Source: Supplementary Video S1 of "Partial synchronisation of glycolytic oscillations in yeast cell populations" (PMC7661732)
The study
The authors immobilise starved Saccharomyces carlsbergensis cells on a coated coverslip, block respiration with KCN, add glucose once to trigger glycolytic oscillations, and record NADH autofluorescence of each cell to compare single-cell and population rhythms.

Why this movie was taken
It displays the full analysis of one experiment at cell density 0.1% (232 cells). These are computed maps and plots, not raw fluorescence. Top row: filtered oscillation amplitude (-1 to 1), phase (0 to 2π), period (20-70 s), and relative order parameter Ri (0 to 1; 1 = cell in phase with the population mean). Bottom row: phase shift from the mean phase (-π to π), histogram of phase shifts, histogram of frequencies (mHz), and unit circle with each cell's phase (asterisks); the line from the centre to the red circle has a length equal to the population order parameter. Map axes are pixels (0.33 µm each); field diameter 169 µm. Clock runs 0-1400 s, about 4 s per frame; glucose was added at -158 s.

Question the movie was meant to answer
How are amplitude, phase, period and frequency distributed among the cells and in space, and do these distributions change over time?

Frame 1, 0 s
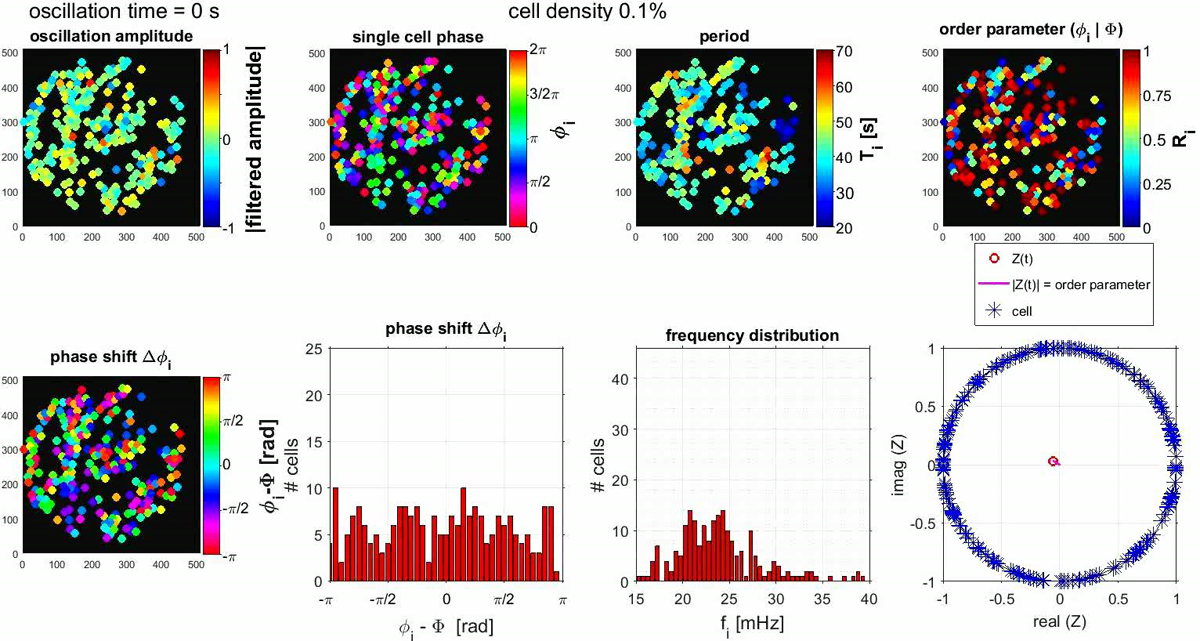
Each starved yeast cell is a self-contained metabolic oscillator. Glucose enters through transporters and feeds glycolysis, where allosteric control of phosphofructokinase by adenine nucleotides, together with ATP's use and regeneration along the pathway, is known to make flux rise and fall. NADH follows as GAPDH produces it and alcohol dehydrogenase reoxidises it while reducing acetaldehyde to ethanol. Cyanide stops respiratory NADH oxidation and also traps some acetaldehyde, the diffusible metabolite thought to couple cells. At 0.1% density, the secreted signal is probably dilute, so the experiment tests whether immobilised cells keep individual rhythms or drift toward a common one.

Now, 158 s after glucose, the cells are oscillating but the population is essentially desynchronised. Their phases occupy the whole unit circle, the phase-shift histogram is nearly flat, and the order parameter is only about 0.06. Neighbours often differ in phase, so no obvious wave or synchronous domain appears. The many high Ri values do not contradict this if Ri varies as the cosine of half the phase shift, since random phases would then score high often. Most cells cycle at about 20-25 mHz (40-50 s), with a faster tail; a small cluster at one field edge has periods near 20-25 s, perhaps reflecting local conditions or weak, noisy oscillations. Filtered NADH excursions are modest.

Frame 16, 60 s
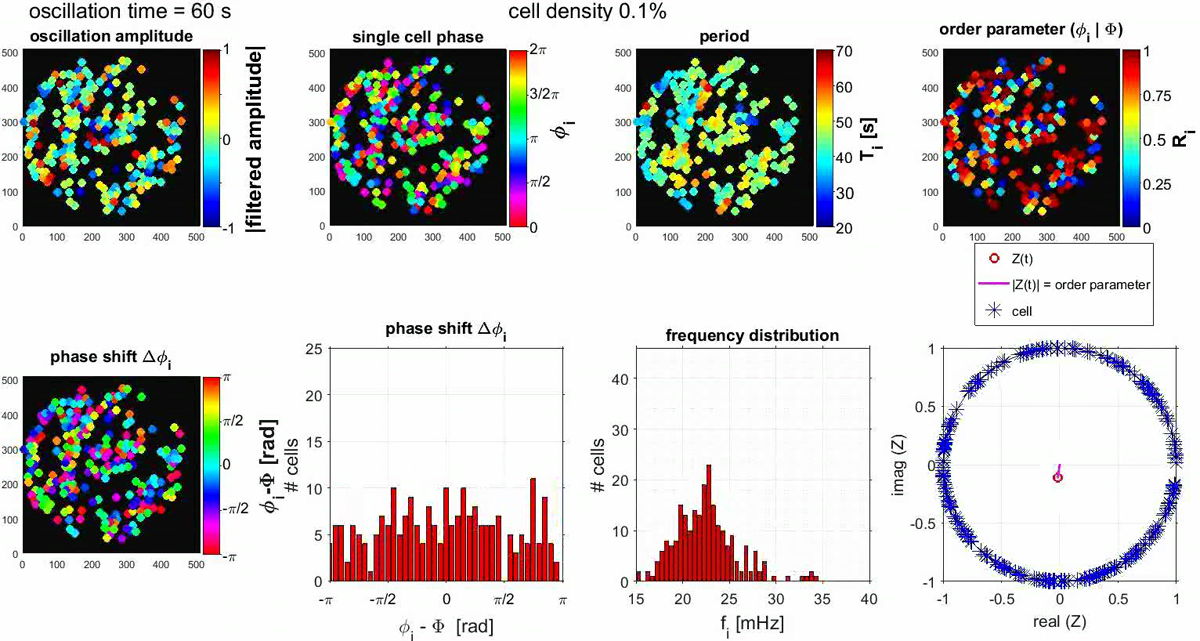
The cells are settling into stronger, more similar rhythms without aligning their phases. The frequency distribution has gathered around 22-23 mHz (about 44 s), its peak rising from about 14 to 23 cells while most of the fast tail disappears. More cells now reach strongly positive or negative filtered NADH values, so individual swings have grown. Each cell's glycolysis is probably leaving its start-up transient and approaching a limit cycle set by its own uptake and enzyme levels, although period estimates near the start of a record can also be unstable.

The fast cluster at the field edge slowed to about 40 s within roughly 30 s, so weak, noisy early oscillations now explain it better than a lasting local condition.

Phases still fill the circle. The population mean rotates about once in 47 s, close to the cells' own period, but its length is only about 0.1, little above chance for 232 independent cells. Similar frequencies therefore do not yet show coupling.

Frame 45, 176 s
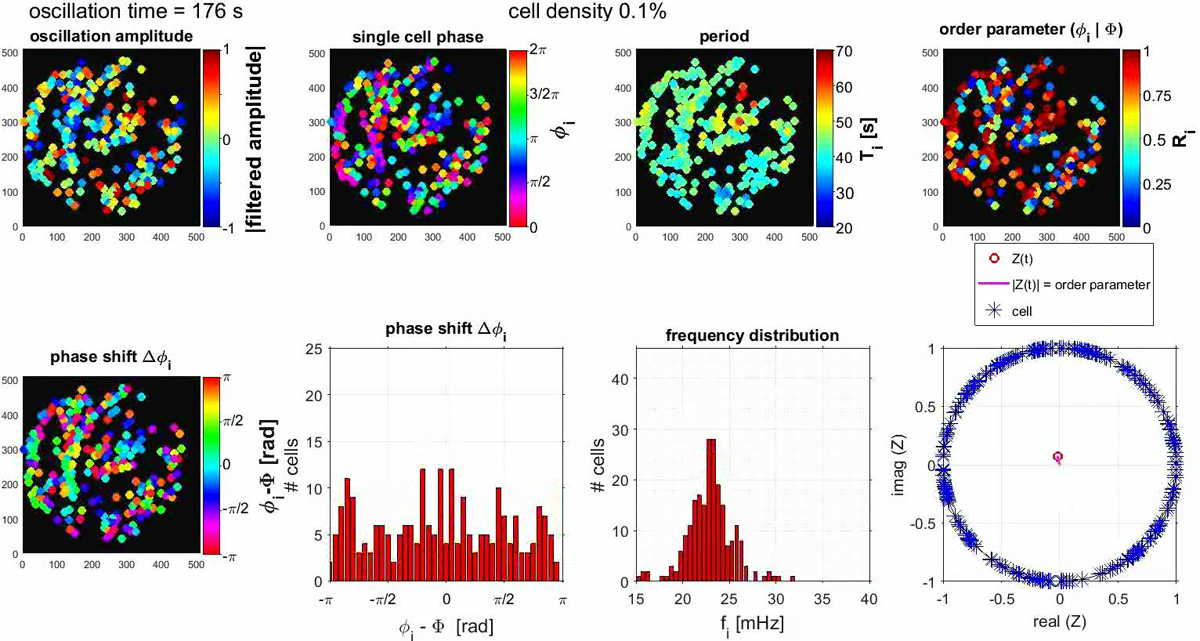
The cells' glycolytic clocks have converged in speed but not in timing. Within the first 20-40 s of this interval the frequency distribution tightened, losing most of its slow and fast shoulders. It then held, with most cells near 20-26 mHz, and the period map became more uniform. Since the peak height varies from moment to moment, the narrowing looks like an early settling, not a continuing trend. Each cell has probably reached its own sustained rhythm, set by similar enzyme content and glucose supply. A few outliers remain, including a slow cell near the field centre and a small faster group.

Phases still cover the circle. The order parameter rose only to about 0.15, then fell back to about 0.07, the chance level for 232 independent cells. Some neighbours share a phase, but no lasting domain or wave forms. A remaining spread of 1-2 mHz can shift cells by roughly a radian over this interval, so without effective acetaldehyde coupling they would keep drifting apart.

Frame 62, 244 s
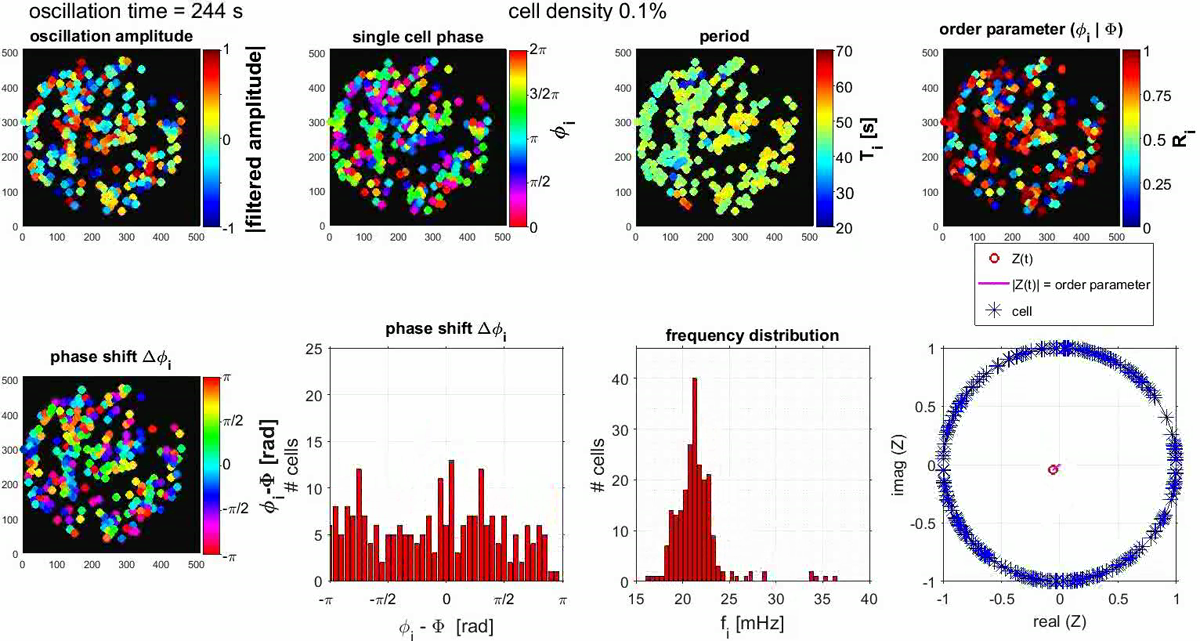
The cells' glycolytic clocks are slowing together while their phases stay independent. The most common frequency slid from about 23 to 21-21.5 mHz, so a typical cycle lengthened from about 43 to 47 s. Because most of the distribution moved, a shared cause is likely, perhaps a gradual fall in glycolytic flux or a change in ATP demand as starved cells adapt to glucose. The few fast outliers at the end are probably brief misestimates, since similar tails come and go.

The rhythms also became more alike: after broadening briefly near 200 s, the distribution narrowed and its peak reached 36-40 cells. My earlier reading that narrowing had ended was premature. Slowing is uneven, with many cells in one half of the field nearing 50 s while the other half stays around 43-46 s, perhaps through a local difference in conditions.

Coupling could also narrow frequencies, but phases still fill the circle and the order parameter stays near 0.07, arguing against effective acetaldehyde synchronisation.

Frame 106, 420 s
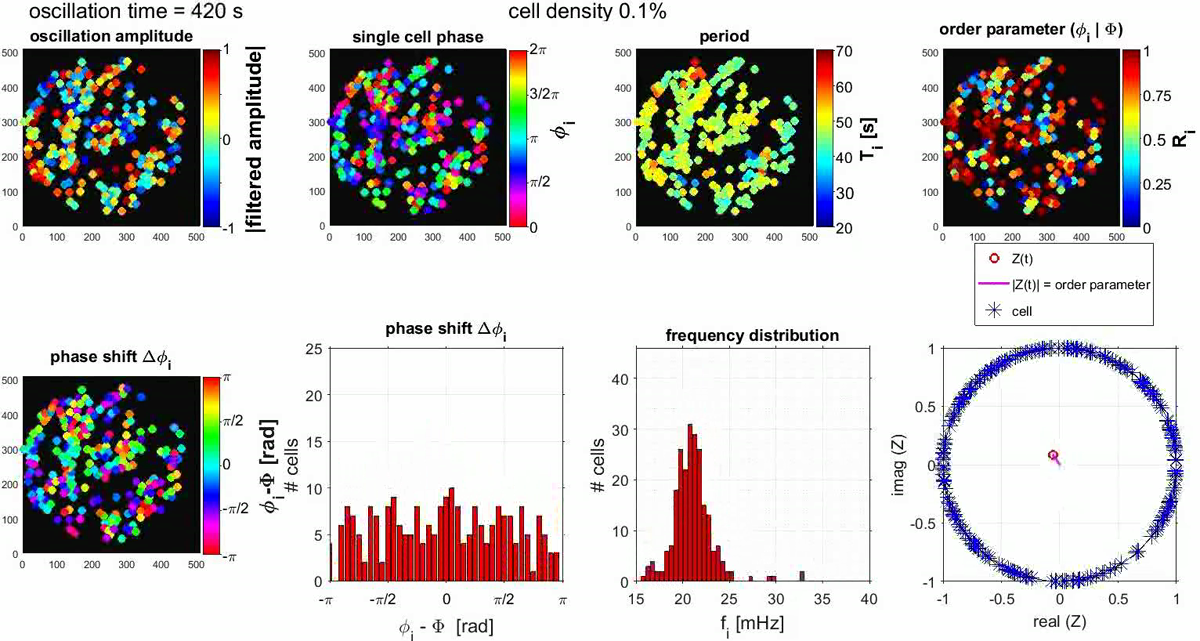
The cells have mostly stopped slowing and now run at a shared pace of about 20.5-21.5 mHz, or 47-49 s per cycle. A steady average suggests that glycolytic flux and ATP demand are roughly balanced, with glucose not yet limiting. Individual rhythms still waver: the frequency peak moves between about 24 and 41 cells, touches 46 for one reading at 368 s, and ends at 31. A few cells lag near 16-17 mHz, perhaps because their oscillations are weaker or their glucose uptake is slower.

The regional split in period did not last. The faster half lengthened toward 48-50 s while much of the slower half shortened, so a fixed local difference in conditions, as I suggested earlier, now looks unlikely.

Over nearly four cycles the whole population stays near chance, with an order parameter mostly at 0.06-0.15. Along one side, however, about 65 cells have been loosely aligned with each other since about 320 s: their own order parameter is about 0.33, roughly twice what scattered groups of that size give, in two patches almost a radian apart. Acetaldehyde shared among near neighbours could hold such patches while remaining too weak to unite the field; similar local starting conditions are the alternative.

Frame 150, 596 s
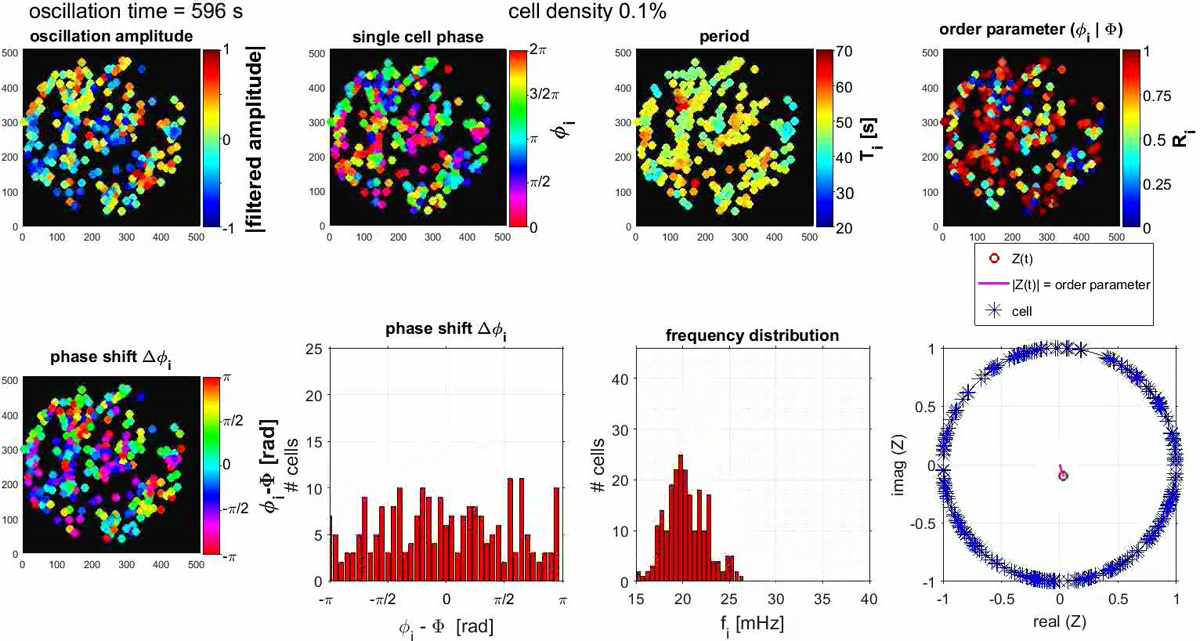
The cells' glycolytic clocks are becoming less uniform in pace, again without the population falling into step. The commonest frequency has eased to about 20 mHz (50 s per cycle), but the distribution alternately broadens and tightens, its peak moving between about 24 and 33 cells. The wobble argues against a steady trend, while the small shift suggests that the earlier slowing had not quite finished. Cells with periods near 42 s now sit beside others near 55 s, so differences within individual cells, such as glucose uptake or enzyme content, probably matter more than location.

Fewer cells reach the extremes of filtered NADH than at 420 s. Their oscillations may be weakening, which would make period estimates noisier and could itself explain part of the spread.

The loosely aligned group along one side persists, with its own order parameter near 0.35, while the other regions stay close to chance. The whole population's value rises to about 0.2 near 508-528 s, more than 232 independent phases would usually give at one moment, then falls below 0.1 by 596 s. Local acetaldehyde coupling could hold the group while still failing to carry the rest of the field; the brief population rise could be other cells drifting into overlap with it.

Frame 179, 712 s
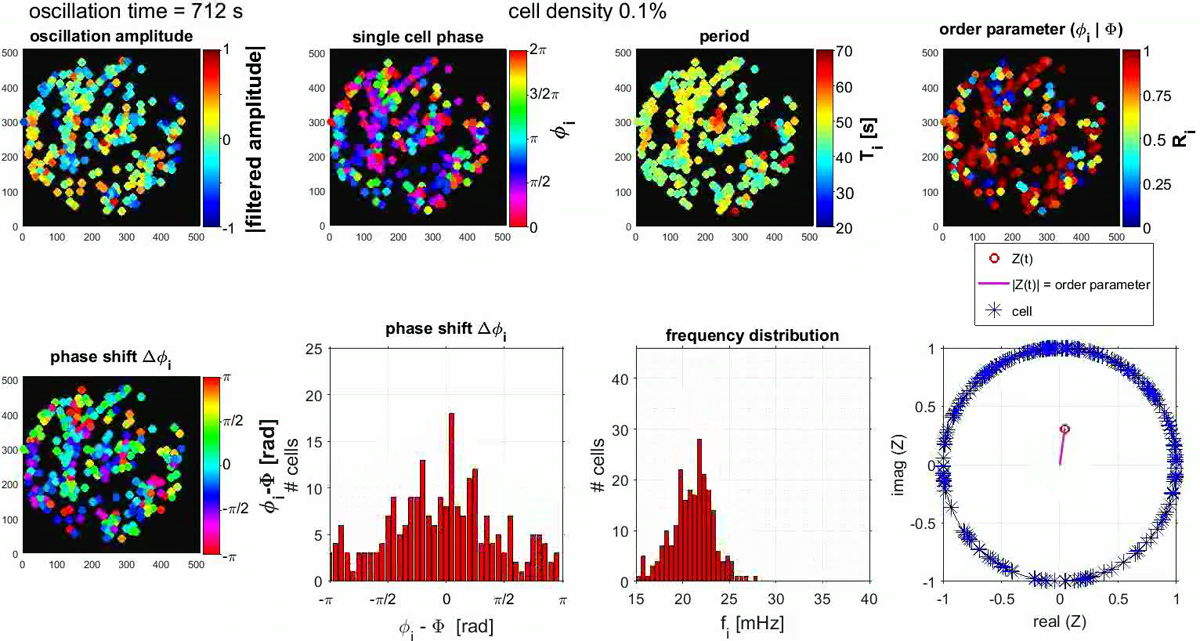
The cells are now drawing partly into step across much of the field, a sustained alignment that chance cannot easily explain. The order parameter stayed near 0.1 until about 636 s, then climbed to about 0.2 by 656 s and 0.3 at 712 s, more than a full cycle of sustained growth. Phase shifts have gathered around the mean, although some cells remain in antiphase. The alignment is regional: the side that was already loosely aligned and the centre reach about 0.4 among themselves, while the opposite side and one upper margin stay at the level of unaligned cells.

Their clocks did not simply lock in pace. Frequencies broadened and grew a fast tail, then regrouped near 21-22 mHz (about 46 s), still spread over several mHz. Filtered NADH swings are smaller, so these tail values may be poor estimates from weak rhythms.

Weaker oscillators should be easier to entrain, so accumulating acetaldehyde may now be extending the local alignment to more cells. A shared background fluctuation in weak signals could look similar, but it would have to be uneven across the field.

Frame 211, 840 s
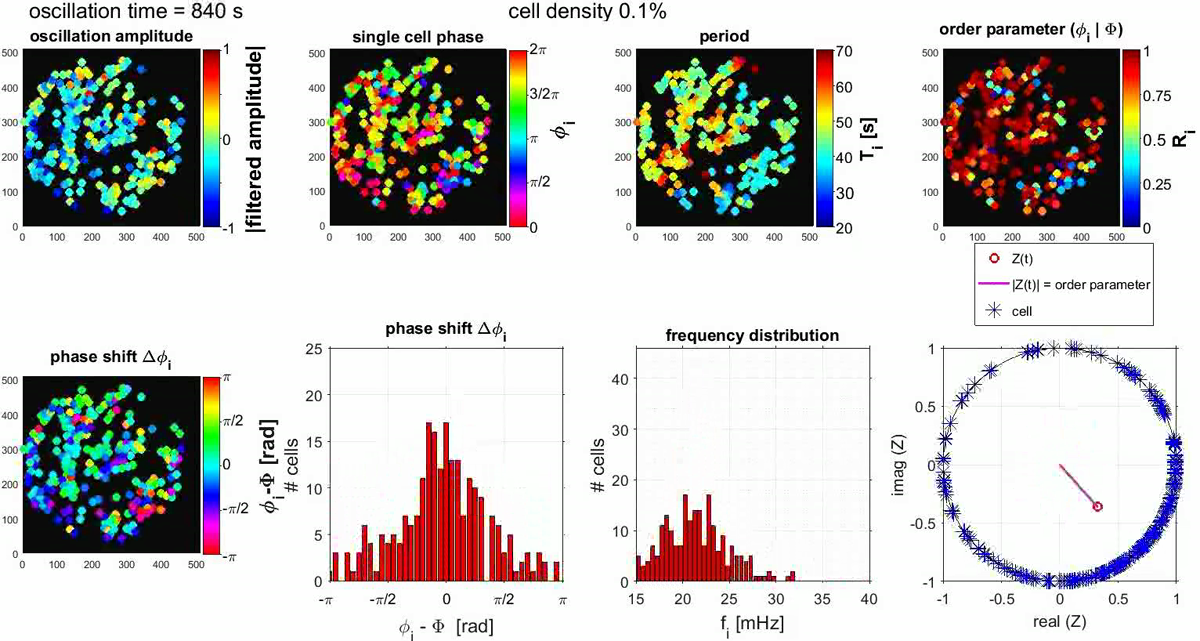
The cells are moving further into step, and the alignment spreads to regions that had not joined. The order parameter climbs almost steadily from about 0.3 to 0.48, phase shifts gather around zero, and fewer cells remain in antiphase. The centre and the first-aligned side strengthen to about 0.6 among themselves. The opposite side and one upper margin, near 0.2 at first, rise toward 0.4-0.5 after about 800 s and run later than the mean. The population mean turns about 2.6 times, once every 48-49 s.

Pace becomes less uniform meanwhile: the frequency peak falls from 28 to 17 cells and a tail appears above 30 mHz. By 840 s many cells toward the lower edge of the field run near 40 s, and on average ahead of the mean, while others exceed 50 s. Synchrony is therefore not arising from matched frequencies. In separate experiments, oscillating yeast cells were likewise entrained by phase shifts, with their frequency distribution little changed (PMC4371117). Weak rhythms also give noisy periods.

Spread from early-aligned to later regions over several cycles favours acetaldehyde coupling of weakening oscillators. An uneven background fluctuation remains possible, because filtering can make it look rhythmic.

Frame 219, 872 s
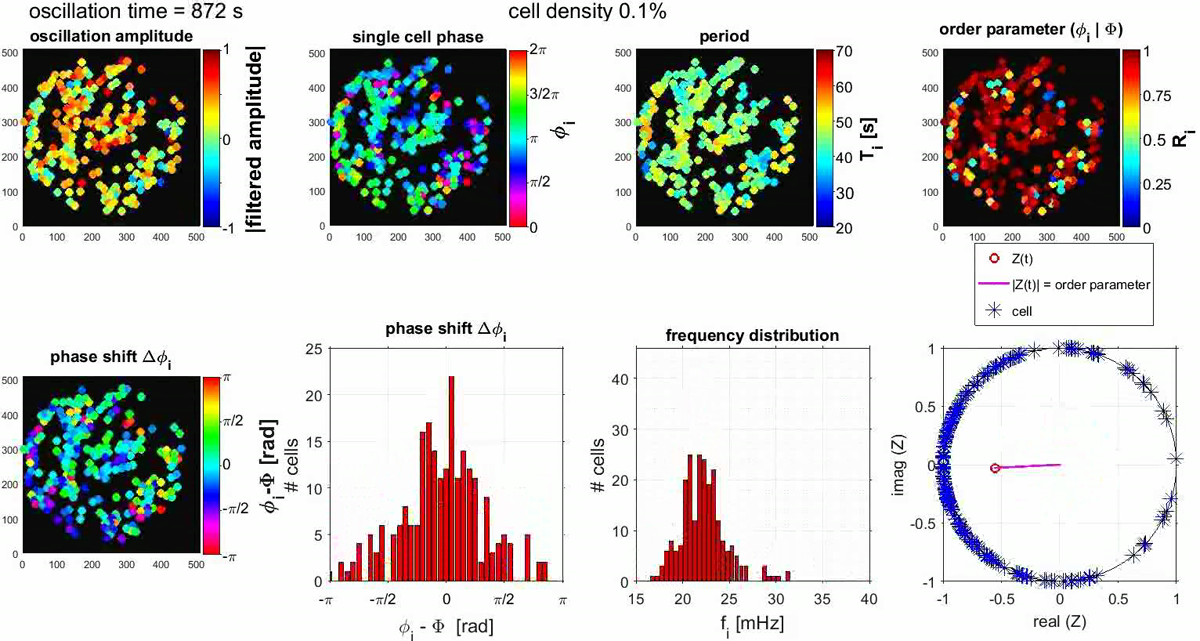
The cells are now converging in pace as well as timing, which weakens my last point that synchrony was growing without matched frequencies. The order parameter rises smoothly from about 0.48 to 0.56 over roughly two-thirds of a cycle. The frequency distribution tightens around 20-23 mHz, its peak growing from 17 to about 25 cells, and most periods now fall near 43-50 s. NADH shifts from mostly below to mostly above baseline across much of the field, so many cells are sharing one glycolytic swing.

The faster edge was temporary: its cells passed through scattered fast and slow estimates before most rejoined the common pace. They may have been adjusting their phase to the group, although weak rhythms would give similar jumps. Poorly aligned cells remain mostly near the field margin, perhaps because their signals are weaker there.

Converging phase and frequency fits acetaldehyde entrainment better than chance overlap, but a shared background fluctuation could also produce both.

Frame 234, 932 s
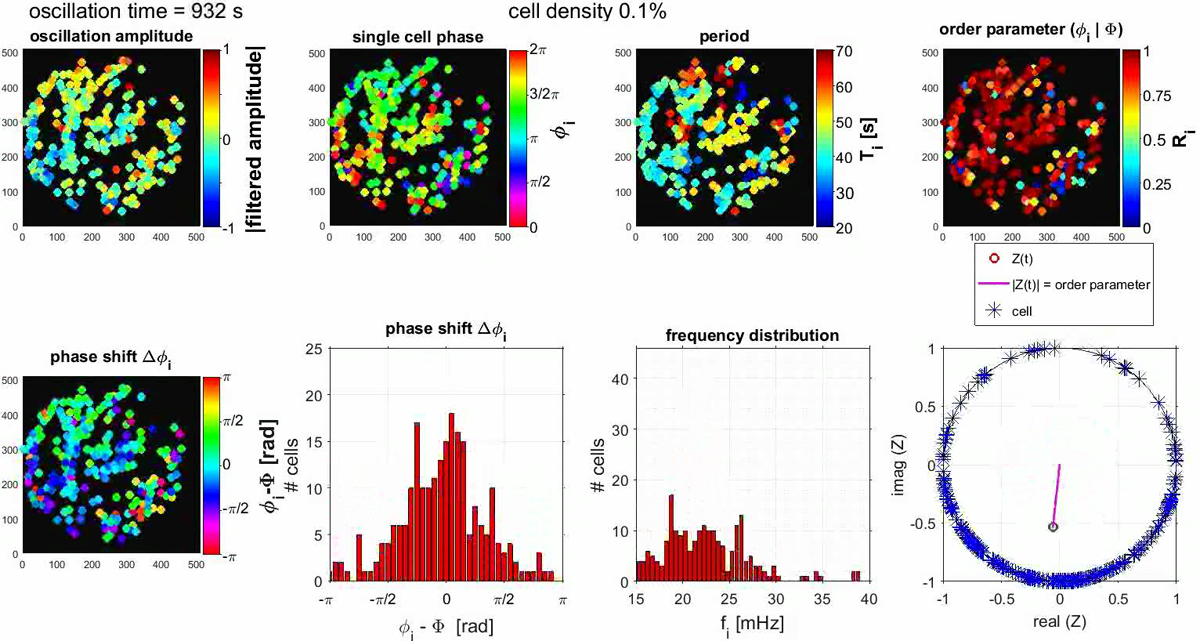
The cells have stopped gaining synchrony and are holding a partial alignment. The order parameter stays near 0.55-0.58 for about a full cycle, then eases to about 0.53, too small a drop to call a decline. The mean phase turns once in about 48 s, and filtered NADH falls and rises across much of the field, so most cells share a glycolytic swing. The least aligned cells remain mostly near one margin.

Their apparent pace disperses meanwhile. After tightening briefly, the frequency distribution flattens from a peak of 31 cells to 17, spanning about 15-27 mHz with a fast tail. Groups near 40 s now sit beside others at 50-60 s, so the convergence in pace I used to support entrainment was temporary.

If that spread were real and the cells uncoupled, phases would probably scatter by around a radian and alignment should fall noticeably. Either acetaldehyde coupling is correcting them, or weak NADH rhythms make the periods unreliable; a shared background signal remains possible.

